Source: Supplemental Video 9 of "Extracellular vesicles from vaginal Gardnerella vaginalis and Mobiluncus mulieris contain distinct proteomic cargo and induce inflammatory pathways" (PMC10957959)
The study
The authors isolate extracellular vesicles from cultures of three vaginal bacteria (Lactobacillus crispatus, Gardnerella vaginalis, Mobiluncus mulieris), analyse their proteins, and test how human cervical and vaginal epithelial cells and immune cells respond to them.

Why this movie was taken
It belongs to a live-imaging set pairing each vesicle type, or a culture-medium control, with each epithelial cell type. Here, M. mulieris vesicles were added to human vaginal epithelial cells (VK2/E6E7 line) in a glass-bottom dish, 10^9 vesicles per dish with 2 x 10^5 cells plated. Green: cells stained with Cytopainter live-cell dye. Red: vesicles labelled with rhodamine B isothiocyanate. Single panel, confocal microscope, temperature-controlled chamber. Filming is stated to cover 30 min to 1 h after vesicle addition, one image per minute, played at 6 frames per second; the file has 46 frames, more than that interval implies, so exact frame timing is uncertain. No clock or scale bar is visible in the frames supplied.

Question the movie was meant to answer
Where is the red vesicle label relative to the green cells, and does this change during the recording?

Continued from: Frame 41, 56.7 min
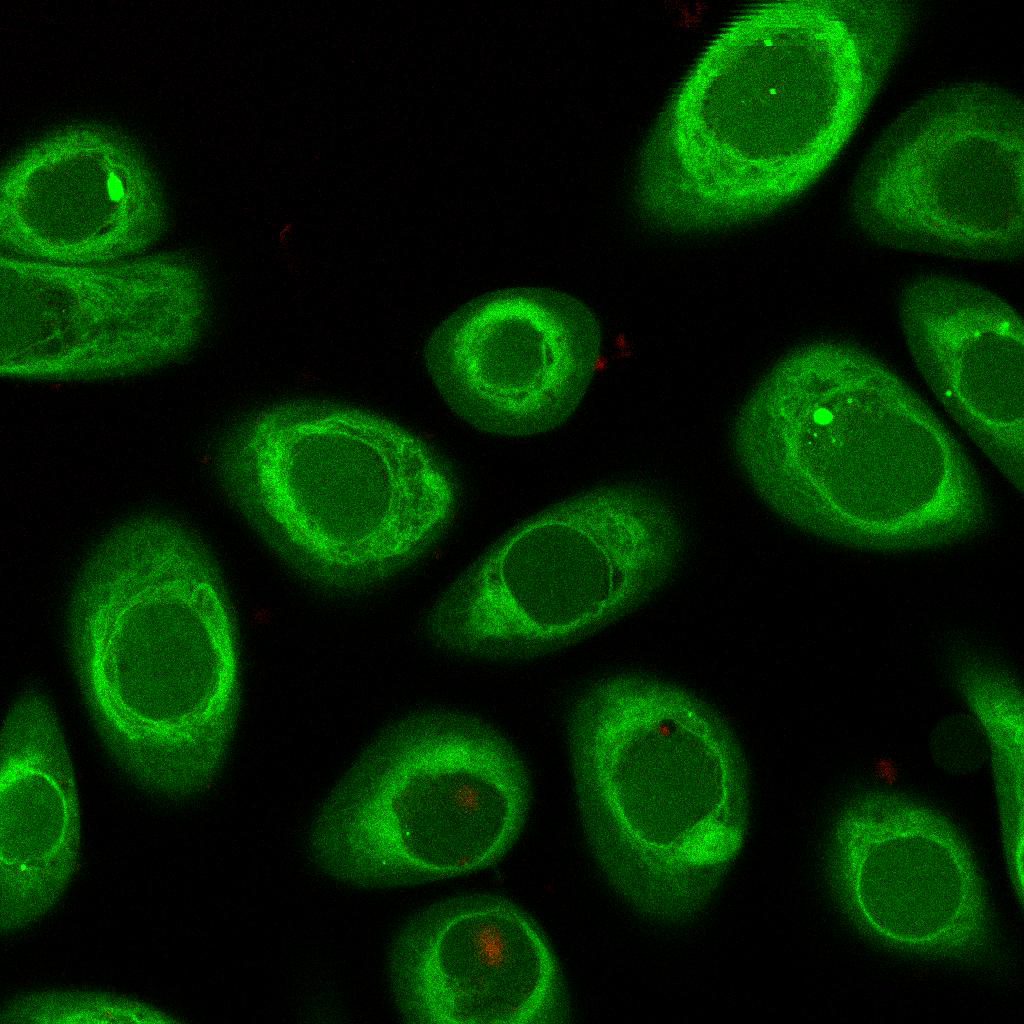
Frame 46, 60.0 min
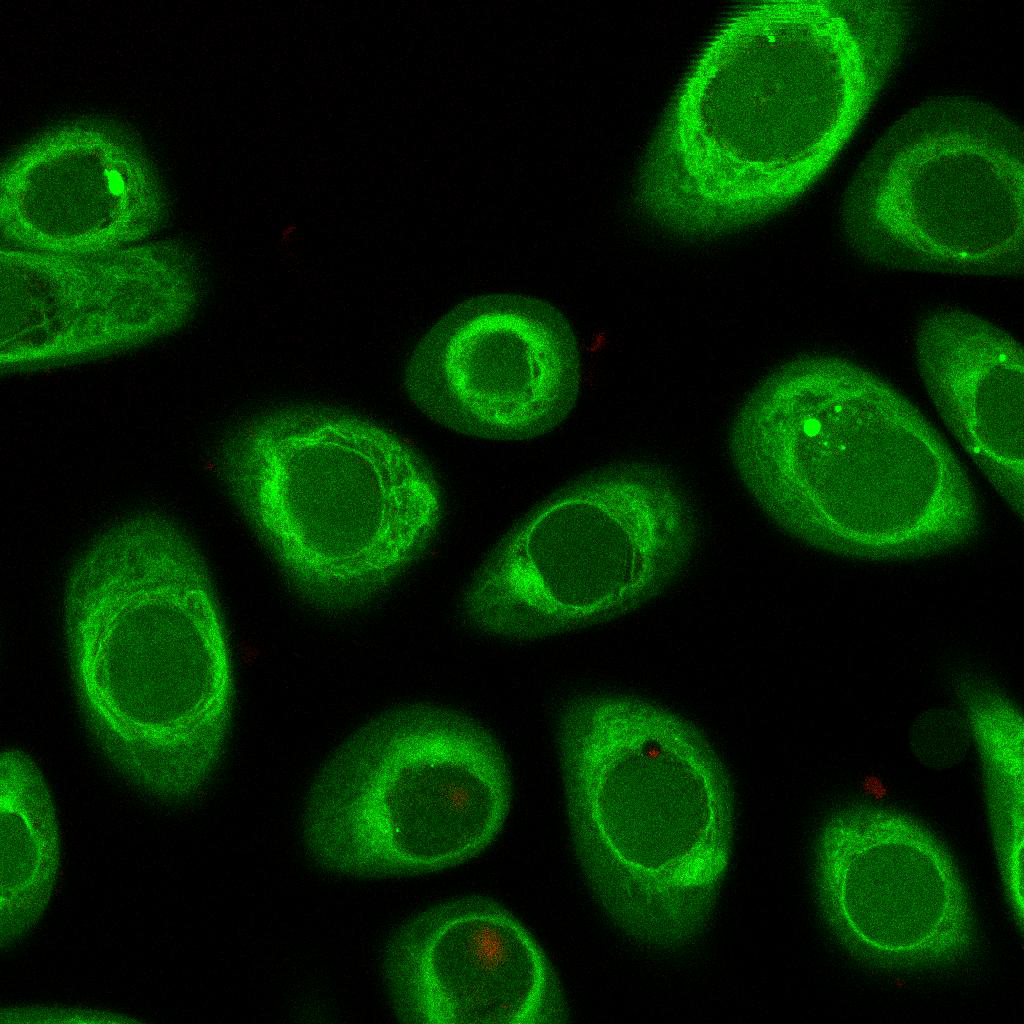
The cell that recoiled earlier is partly redistributing its compressed contents. Its bright bulge shrinks by about a quarter and merges into a smoother outline as cell and nucleus advance together, as expected when ER and cytoplasm spread out again after retraction, although it is still the brightest part of the cell. The vesicle spot stays at the edge of its round dark space through this movement, keeping its place against the nucleus. This favours a vacuole or large endosome, though a deep surface pocket is not excluded.

The formerly narrow, now round cell moves away, and its main patch follows at a similar short distance, supporting a tether. The compact spot at its margin is lost by about 58 min, through release, uptake or loss from the plane. The lower-right cell still carries its patch. The oval cell's abandoned patch keeps drifting along that cell's flank, while isolated label in the open gap hardly moves.

In the lower cluster, the upper cell's deposit is now faint, and both deposits remain unresolved in depth. By the end, most separate patches are still outside or on cell margins, but most of the label signal overlies cells, chiefly because of the single large deposit over the lower nucleus. That reflects the cell coming into the plane around it rather than a general inward shift. The spindle-shaped cell's spot remains the most convincing candidate for internalization.

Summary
Cultured vaginal epithelial cells crawl, reshape and encounter scarce aggregates of *M. mulieris* vesicles. Cytopainter outlines nuclei and a probable ER meshwork. At 30 min, label is mainly beside or against cell margins, with a little over a few cells. As neighbours move in different directions, they separate carried aggregates from those left behind: the lower-right cell's patch accompanies it, whereas the oval cell withdraws from its patch by 48.7 min and isolated label in the gap hardly moves. The abandoned patch later drifts along the oval cell's flank, so it is not fixed to the glass. From about 34 to 44.7 min, a small cell comes into the optical plane around the brightest label, an apparent inward change that need not be uptake. The spindle-shaped cell snaps in its tail around 52 min, and the central cell retracts its own at 53–55 min, probably through rear-adhesion release and myosin contraction. Tail retraction also occurs in the medium-control movie, so it need not be a vesicle effect. The spindle-shaped cell's vesicle spot lies beside a dark, vacuole-like space that grows several-fold from about 43 to 60 min. No cell visibly lyses or blebs extensively.

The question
Partly answered. Most separate patches are extracellular or at cell margins at both 30 and 60 min, and I see no general inward shift. By signal, label overlying cells rises from about one-fifth to two-thirds, but mainly because one large deposit becomes overlapped by the small cell that enters the plane. That deposit blurs as the nuclear section arrives, so it probably lies at or near the cell surface; it and the fainter deposit above do not establish nuclear entry. One site probably holds internalized label: the spindle-shaped cell's nuclear edge, where label was already present at 30 min and stays with the cell. A fainter punctum at the nuclear edge of the cluster's upper cell is a second, weaker candidate. Entry was therefore not recorded. The matching medium-control movie also shows sparse rhodamine patches, including one at a nuclear edge that fades, though far less label overall in its single field. Such a position alone is thus not specific to *M. mulieris* vesicles. Dispersed vesicles too dim to detect, earlier binding and uncertain frame timing limit the answer.

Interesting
First, the space beside the spindle-shaped cell's vesicle spot becomes larger, darker and rounder from about 43 min. It could be an enlarging endosome or macropinosome, a route bacterial vesicles use in other epithelial cells (PMC6036113), or a surface pocket moving into the plane. I am moderately confident it is a vacuole, but an unlabelled dark space also appears near a nucleus in the control. Z-stacks with a membrane dye, fluid-phase dextran and Rab5 or LAMP1 markers would test this.

Second, some aggregates follow cells across a small unstained gap, clearest at the lower-right cell. Thin lamellae, retraction fibres or a sticky glycocalyx could hold them. I am confident of the co-movement, but not of the tether. Membrane and actin labelling, or interference reflection imaging, could reveal it.

Third, several cells keep compact, very bright Cytopainter bodies at the nuclear edge, already present at 30 min. They could be lysosomes, condensed ER or dye aggregates; similar bright bodies occur over a nucleus in the control, so no vesicle effect is shown. Organelle markers would help identify them.

